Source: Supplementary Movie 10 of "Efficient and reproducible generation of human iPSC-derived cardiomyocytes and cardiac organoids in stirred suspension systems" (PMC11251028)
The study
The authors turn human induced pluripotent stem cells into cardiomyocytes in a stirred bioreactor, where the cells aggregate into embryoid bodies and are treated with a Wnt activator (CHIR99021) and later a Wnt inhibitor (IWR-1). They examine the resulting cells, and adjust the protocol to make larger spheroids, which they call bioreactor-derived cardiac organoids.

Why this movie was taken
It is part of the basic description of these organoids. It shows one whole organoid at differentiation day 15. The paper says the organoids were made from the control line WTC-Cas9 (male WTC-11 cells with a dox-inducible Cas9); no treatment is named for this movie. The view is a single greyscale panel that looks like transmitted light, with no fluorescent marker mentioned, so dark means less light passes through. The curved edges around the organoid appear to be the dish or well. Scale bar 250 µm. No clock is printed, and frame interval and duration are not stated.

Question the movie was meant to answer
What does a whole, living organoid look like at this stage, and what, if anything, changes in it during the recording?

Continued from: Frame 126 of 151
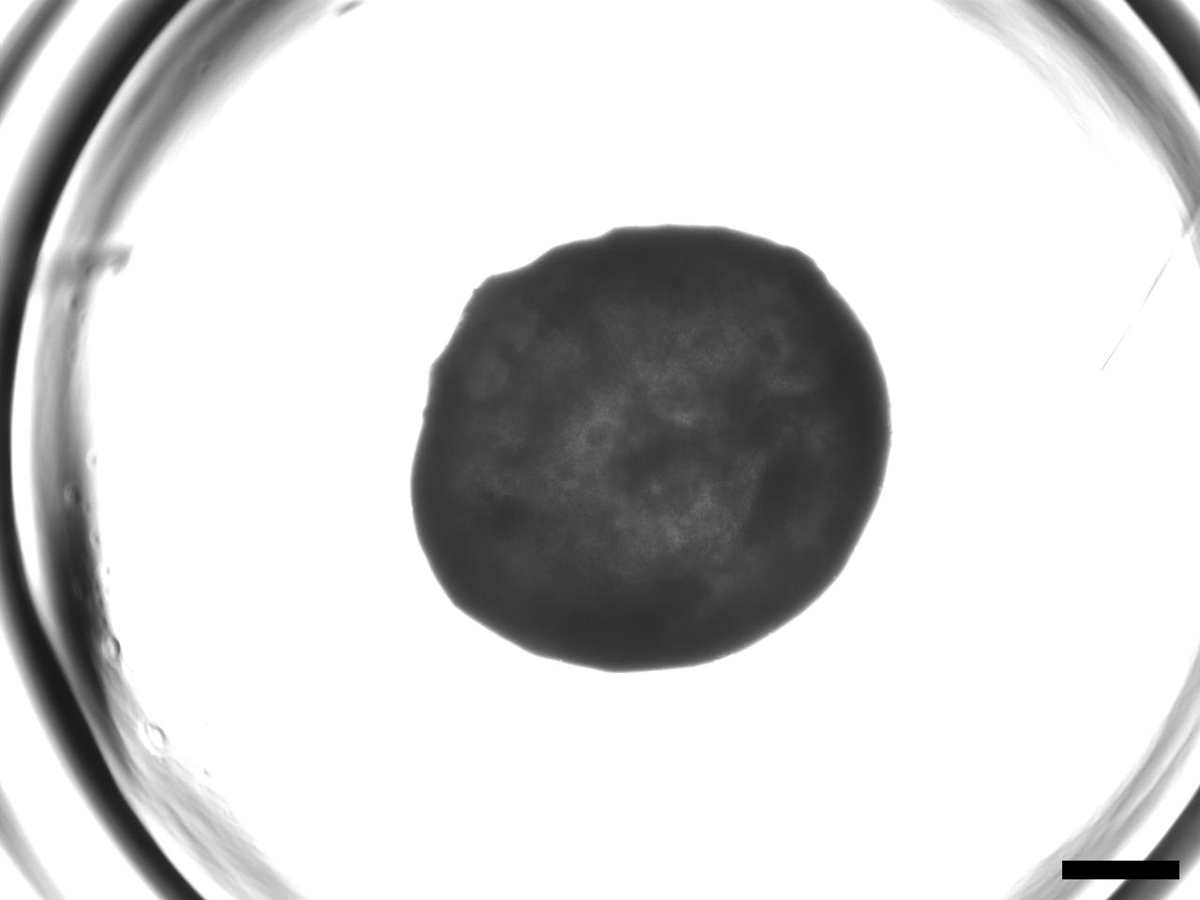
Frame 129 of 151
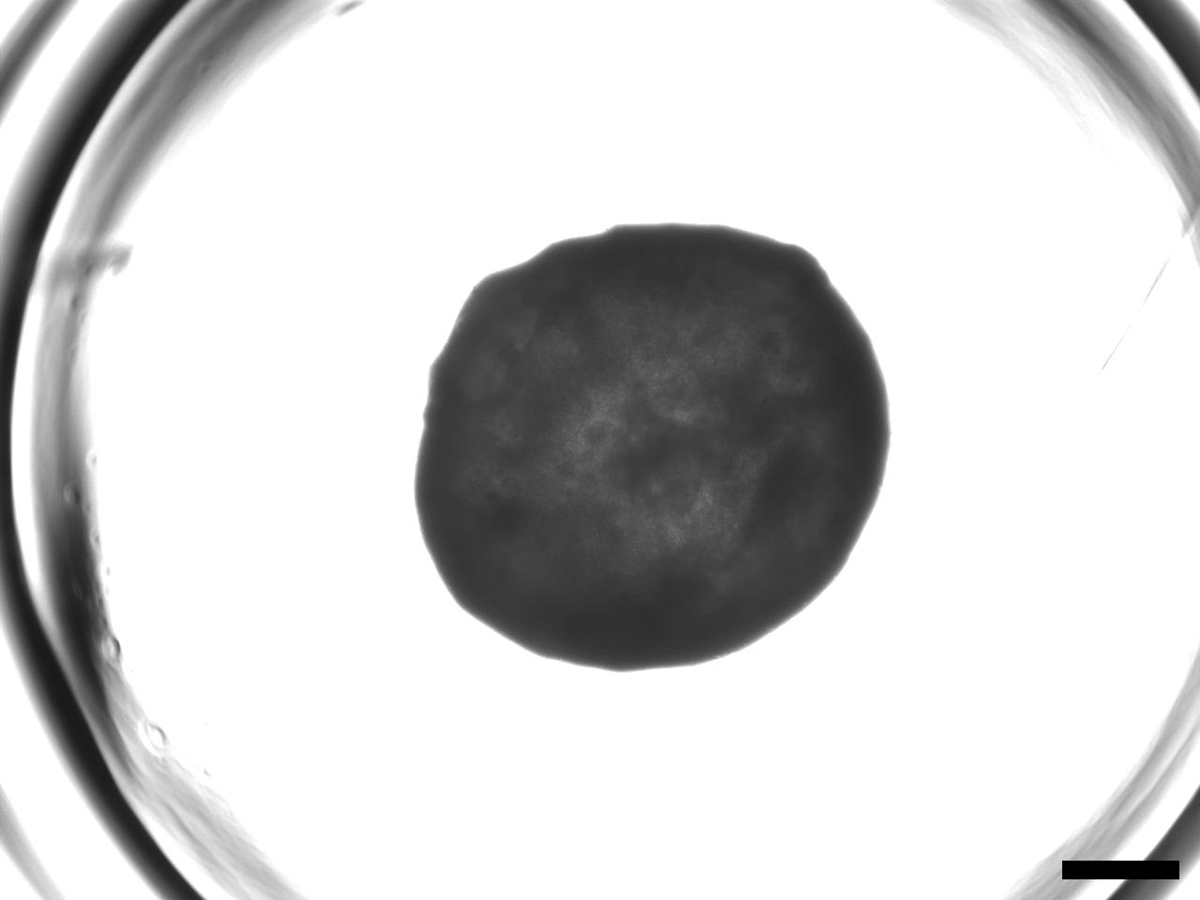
The organoid begins to relax from its second beat, slowly at first, as it did after the first. The inner patches still cover nearly 5% less area than at rest. The flank on the tagged side sinks by roughly another 10 µm, gradually over the three frame steps. The tagged shoulder rises out of its hollow by about 6–8 µm but stays blunt. The notched shoulder moves out by about 5 µm, and the border between the shoulders rises by about 4 µm more. Patches in the lower interior keep moving toward the shoulders by a few micrometres.

The outline follows the same stage of the first beat to within about a micrometre, which makes random drift a poor explanation. Most of the shortening remains, so calcium has probably only begun to fall and most cross-bridges that formed are still attached or being replaced. The border's partial recovery reflects redistribution of tissue as much as lost tension. The underside moves inward by about 3 µm.

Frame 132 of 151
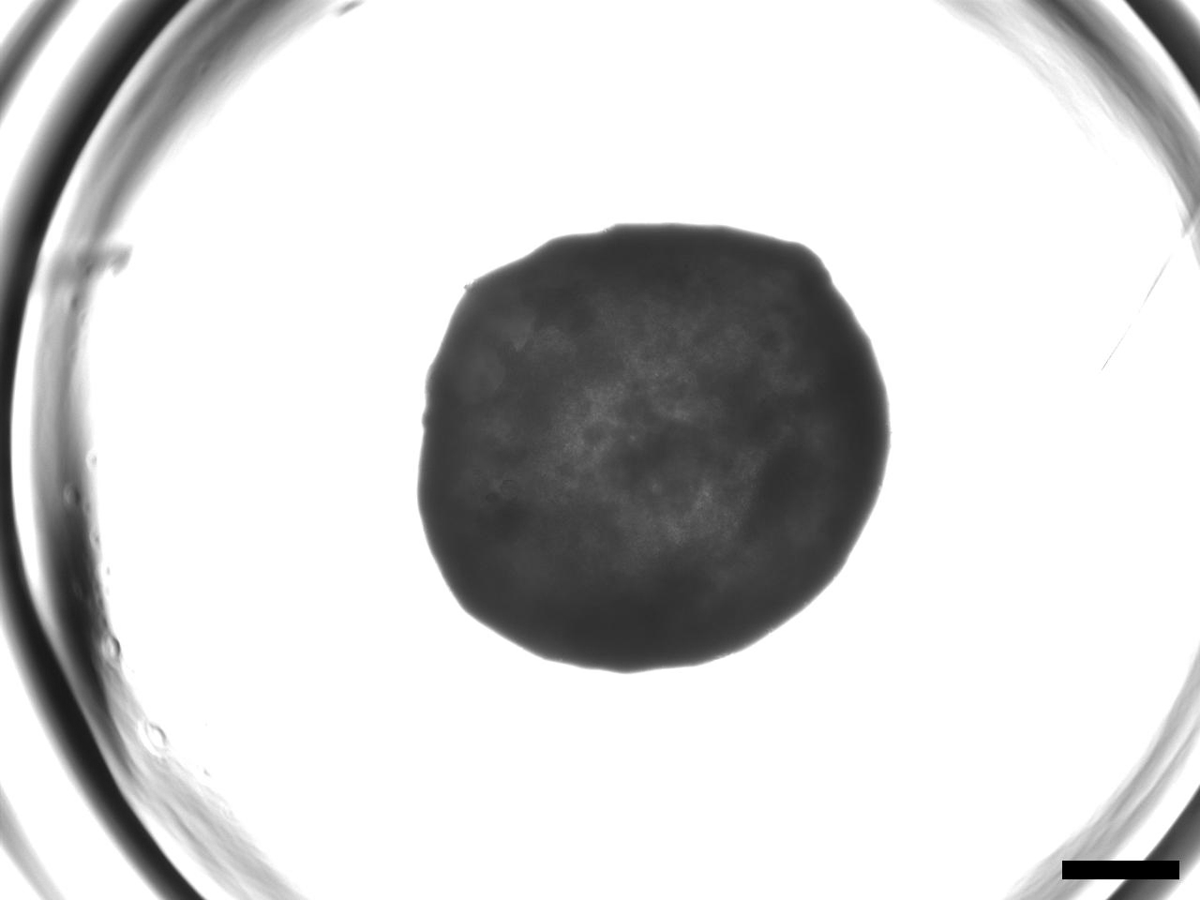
The tagged shoulder now releases abruptly, just as it did in the first beat. The border there eases outward over two frames, and then the tissue just beneath it slides back by about 10 µm in a single frame step, with the tag starting to return to profile. The notched shoulder moves outward by about 6 µm, and the flank on the tagged side draws in by a similar amount. The inner patches loosen only a little, to about 4% below their resting area.

In both beats this release comes about nine frames after contraction begins, although the beats started differently, so the delay probably reflects a fixed property of this tissue rather than the route of excitation. Cardiomyocytes there may clear calcium and release cross-bridges at that moment. Alternatively, tension may fall smoothly until folded or stretched surface snaps back, which would better explain the sudden step; these frames cannot separate these. The lower interior still moves toward the shoulders by about 6 µm while the border beneath it moves out slightly, so a roll of the body probably contributes.

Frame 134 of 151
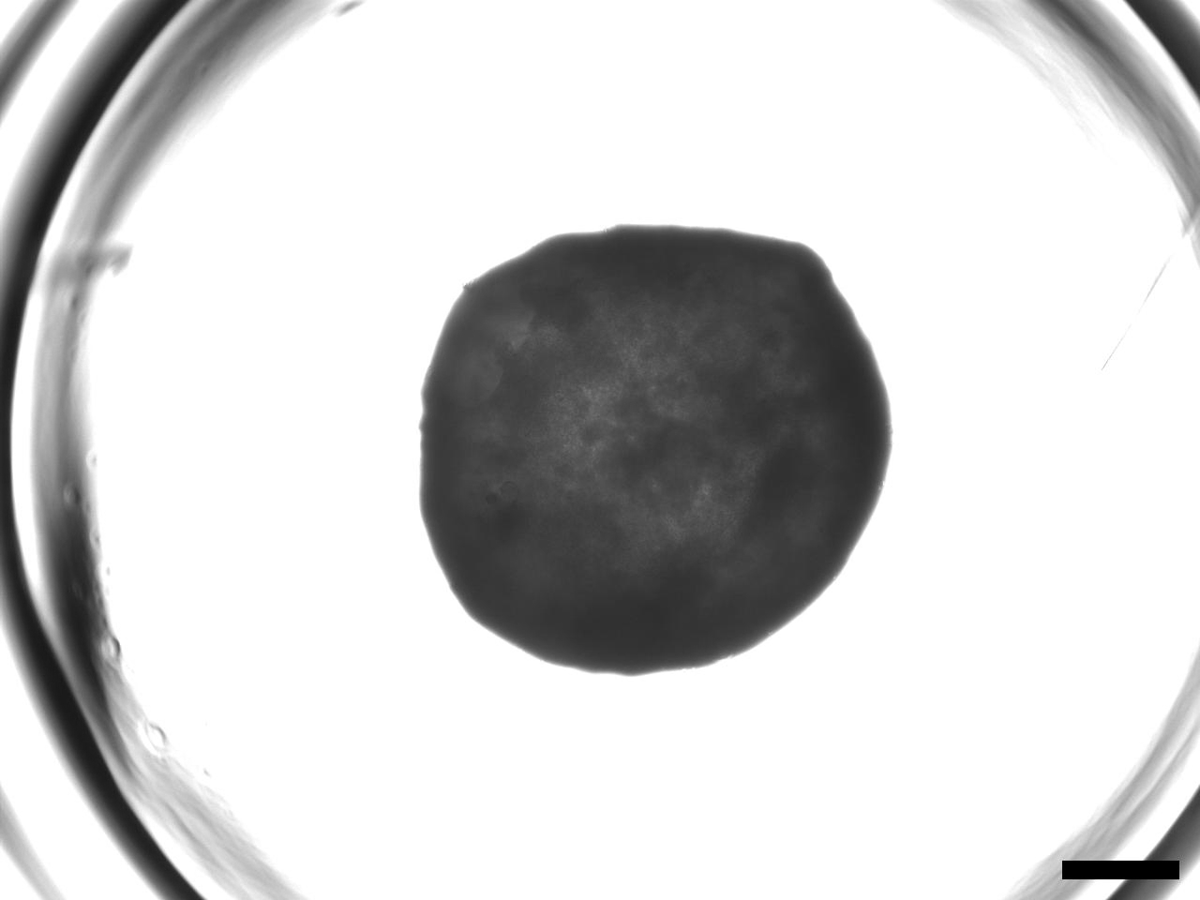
The organoid is in the fast part of its second relaxation, as it was at the same delay in the first beat. The area covered by the inner patches recovers from about 4% to less than 3% below rest. The tagged shoulder, which released in the last note, keeps moving outward by 6–8 µm, and its tag stays in profile. The border between the shoulders finally sinks by about 5 µm, the flank just below the tagged shoulder eases outward by 5–8 µm, and the part farther along draws in slightly.

Cardiomyocytes are probably losing tension quickly now, but a good part of the shortening remains. The underside moves outward by about 5 µm while patches in the lower interior move the other way by about 8 µm, to 26 µm from rest. The outline encloses about 1% more area than at rest. As in the first beat, this suggests that the aggregate rolls or twists slightly while tension falls unevenly, although shortening that persists in the lower tissue would look similar.

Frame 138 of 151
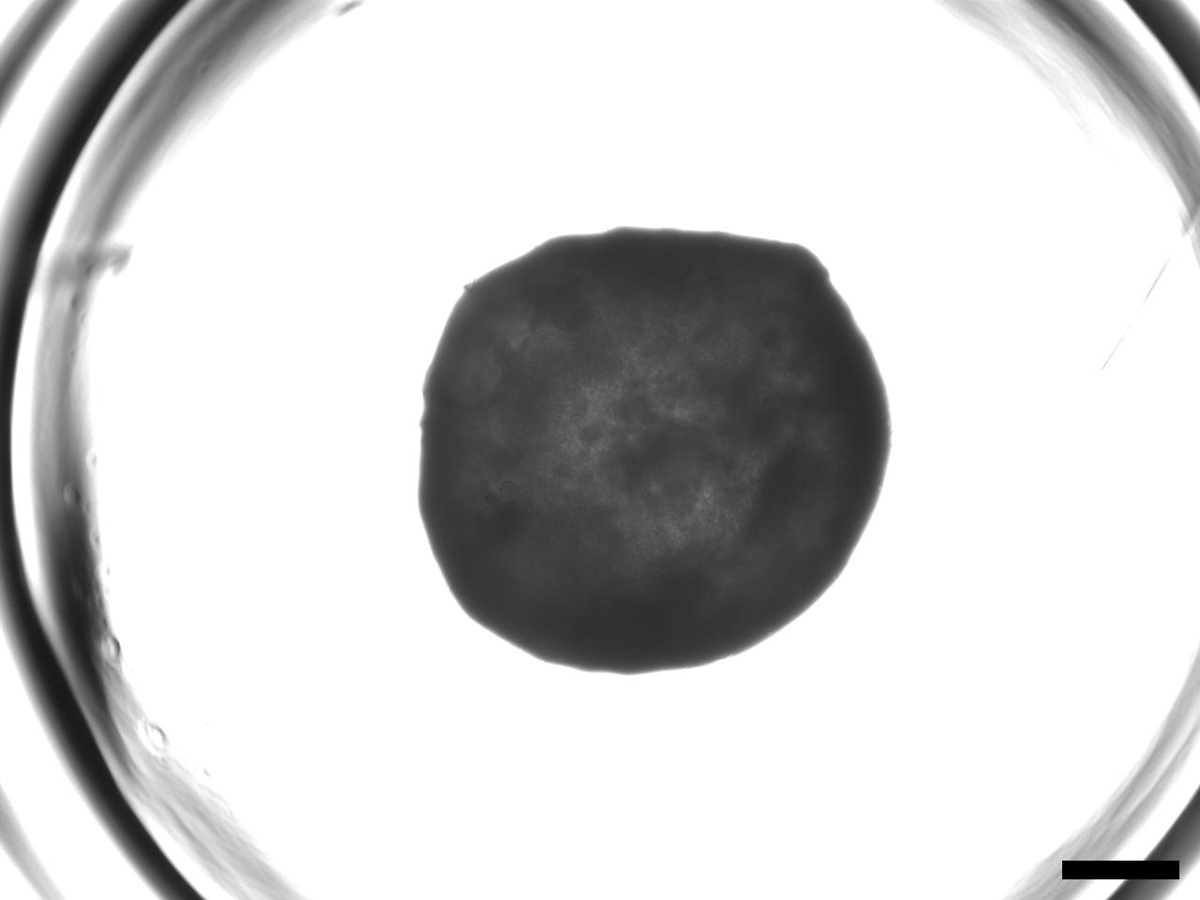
The organoid completes most of its second relaxation. The inner patches spread back to almost their resting area, from nearly 3% below it, and the lower interior slides back by about 13 µm. The border between the shoulders sinks by 6–8 µm while the underside moves in only slightly, so this looks more like flattening of tissue that had been pushed up than a shift of the whole body. The notched shoulder eases inward by about 5 µm, sharpening the notch beneath it, and the tagged shoulder settles back by about 3 µm with its tag in profile.

The first beat looked much the same about fifteen frames after onset, so the two relaxations match even though the beats began differently. Cardiomyocytes have probably cleared most of their calcium and released their cross-bridges, leaving viscous settling of tissue and matrix and a slightly turned pose. The interior spreads rather than converges, so nothing suggests a third contraction.

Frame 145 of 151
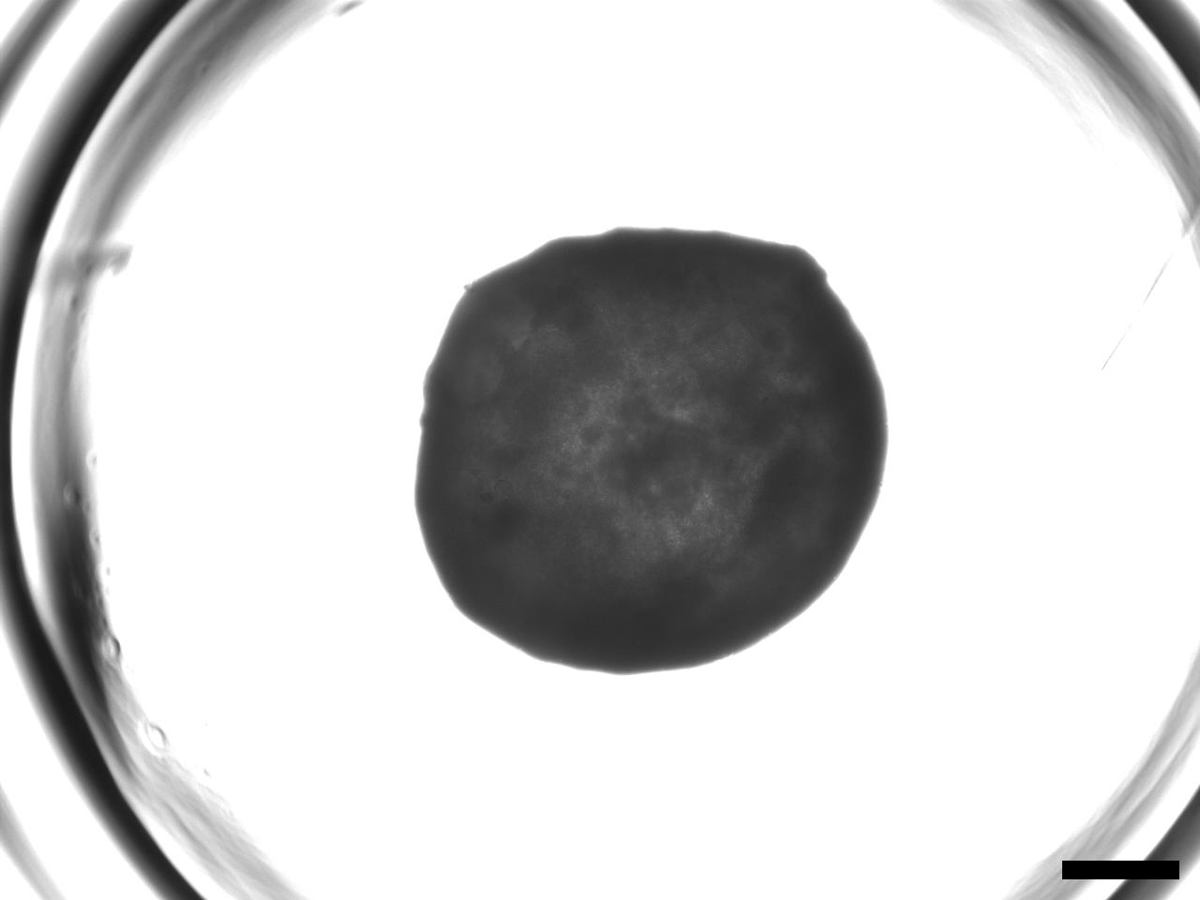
The organoid is settling back into rest, and it repeats the slow recoil that followed its first beat. Over seven frames the flank on the tagged side eases outward by roughly 8–10 µm, while the notched shoulder and the flank below it draw in by about 6 µm, so the overall width hardly changes. Patches in the lower interior slide back by about 9 µm, the border between the shoulders has stopped sinking, and the tag keeps its place.

The first beat showed the same movement at a similar delay, so random drift is now a weak explanation. Each contraction probably rolls or twists the aggregate slightly on its support, by about a degree in the plane of view, or strains its outer tissue; viscoelastic recoil or gravity then returns it to its resting pose, and these frames cannot separate these. The inner patches keep nearly their resting spacing, so this is not a third contraction. The cardiomyocytes are probably back in diastole, with calcium low and few cross-bridges attached.

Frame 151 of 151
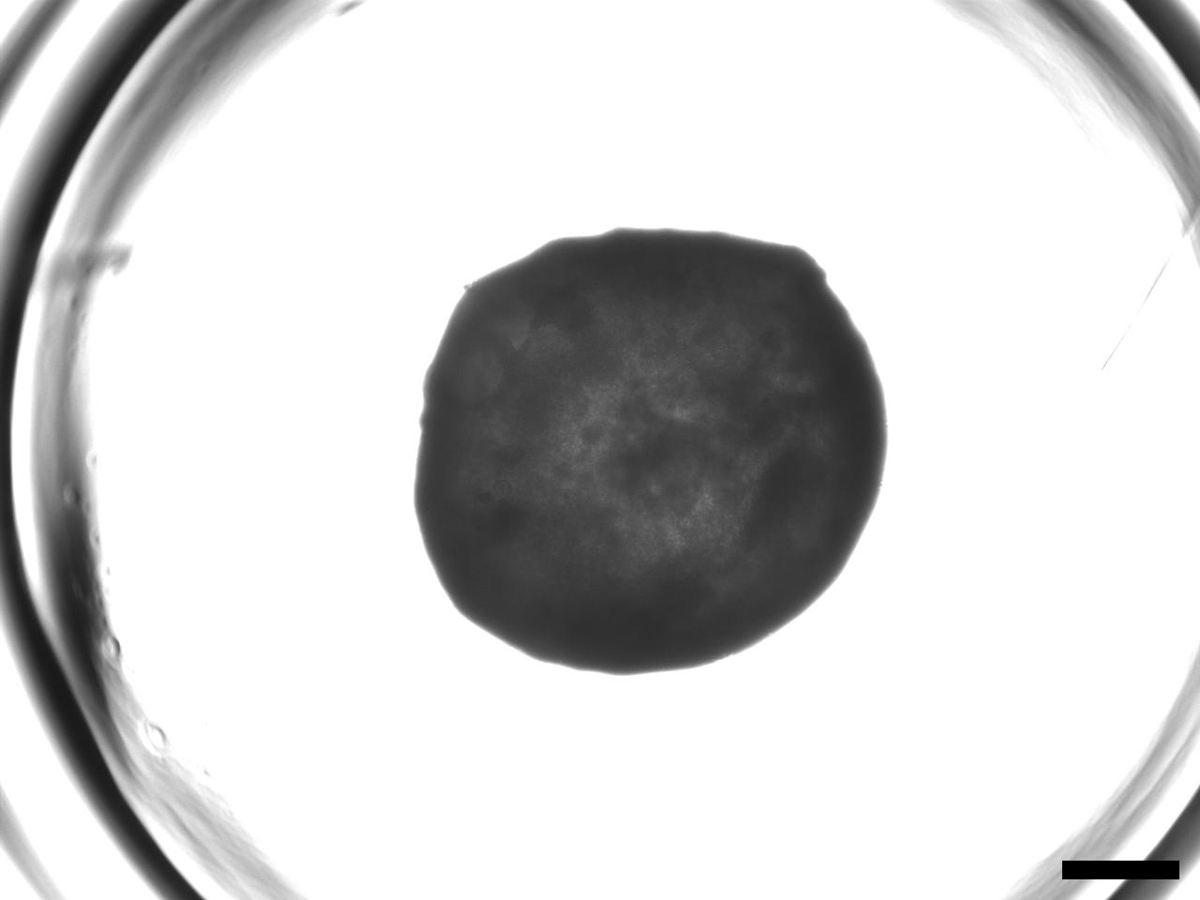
The organoid ends the recording at rest: over these six frames no corner is drawn in and no flank bulges, and the border creeps by no more than a few micrometres. Its shoulders, tag and inner patches hold their places about 29 frames after the second beat began. The outline matches those of the opening frames, which supports the idea that the recording also began in the settling tail of a beat. The cardiomyocytes are probably in diastole, with calcium low and few cross-bridges attached.

Across the whole movie, this living day-15 organoid twitches twice, about 80 frames apart, with shortening that builds over about four frames, slower relaxation and a long pause. No pacing is described, so the beats are probably spontaneous. In both, the inner tissue draws together by 2–3% along each axis, so shortening is not confined to the border, and the contracted shapes agree although the first steps differ. This points to coordinated muscle in a stable arrangement whose excitation may not always start in the same place. Two beats cannot prove or exclude a regular rhythm, and these frames cannot show whether all the tissue takes part.

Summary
This day-15 organoid is a compact human cell aggregate, about 1 mm across, that contains working heart muscle. It rests until frame 42 while a slow creep dies away, then contracts: shortening of the inner tissue builds from frame 43 to a peak at frame 46, when its patches cover about 5% less area than at rest. One shoulder of the border (tagged) is indented, the other (notched) is flattened, and neighbouring flanks bulge. Relaxation is slow to about frame 51 and fast from 52 to 58, with slow recoil and creep afterwards. A second contraction of the same depth starts at frame 123, peaks at 126, relaxes by about 138, and gives way to rest by frame 151, when the outline again closely matches frames 1–4.

From other work, an action potential raises calcium in cardiomyocytes, sarcomeres shorten, and gap junctions spread excitation; calcium removal and elastic recoil then restore shape. That sequence fits the fast shortening and slower return, but voltage and calcium are not visible. The onsets are about 80 frames apart; without a frame interval, no rate in beats per minute follows.

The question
The movie answers the question partly. It shows clearly that the whole organoid is a cohesive, dense body with a patchy interior (frame 1), and that it changes by twitching twice and recovering its shape (compare frames 40, 46, 55 and 70, then 122, 126, 135 and 151). Inner patches converging by 2–3% along each axis, twice, with an outline whose area changes by only about 1%, favour muscle contraction over drift. The beats are probably spontaneous, since no pacing is described; bioreactor aggregates made by a similar Wnt protocol contract spontaneously from day 7 (PMC6831300). The movie does not show cell types, the site of excitation, or whether all the tissue contracts. It also cannot resolve internal layers; sections of a day-15 organoid in Supplementary Movie 11 show large cavities inside a tissue wall, so this one may be chambered too.

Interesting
The two beats start differently. In the first, both shoulders move in frame 43 and the notched side's flank bulges; in the second, the tagged shoulder moves a frame before the notched one (frames 123–124) and its own flank bulges. By the peak the shapes agree. Excitation may arise at more than one site. I am confident of the difference, less so of its cause, since two beats at coarse sampling are few. Fast voltage or calcium imaging over many beats would test this.

The tissue beneath the tagged shoulder releases abruptly about nine frames after each onset (frames 52 and 132), while the lower interior is still moving inward and reaches almost 30 µm at frames 54–55 and 134–135. Uneven relaxation, snapping surface folds, or a roll of the body could explain this. I am confident that it repeats. Imaging several depths with calcium tracking, with and without a myosin inhibitor, would help.

The opening creep retraces the settling after the first beat: frame 1 matches frame 67. An unseen beat probably occurred about 24 frames before the recording, which would make the two intervals roughly 65 and 80 frames. The pauses could then be irregular as well as long. Slow pacemaking or a cool sample are possible, since such cells beat faster when warmer (PMC10098744). I am moderately sure of the earlier beat, not of the irregularity. Long timed recordings at controlled temperature, then ivabradine to block the pacemaker current, would test this.

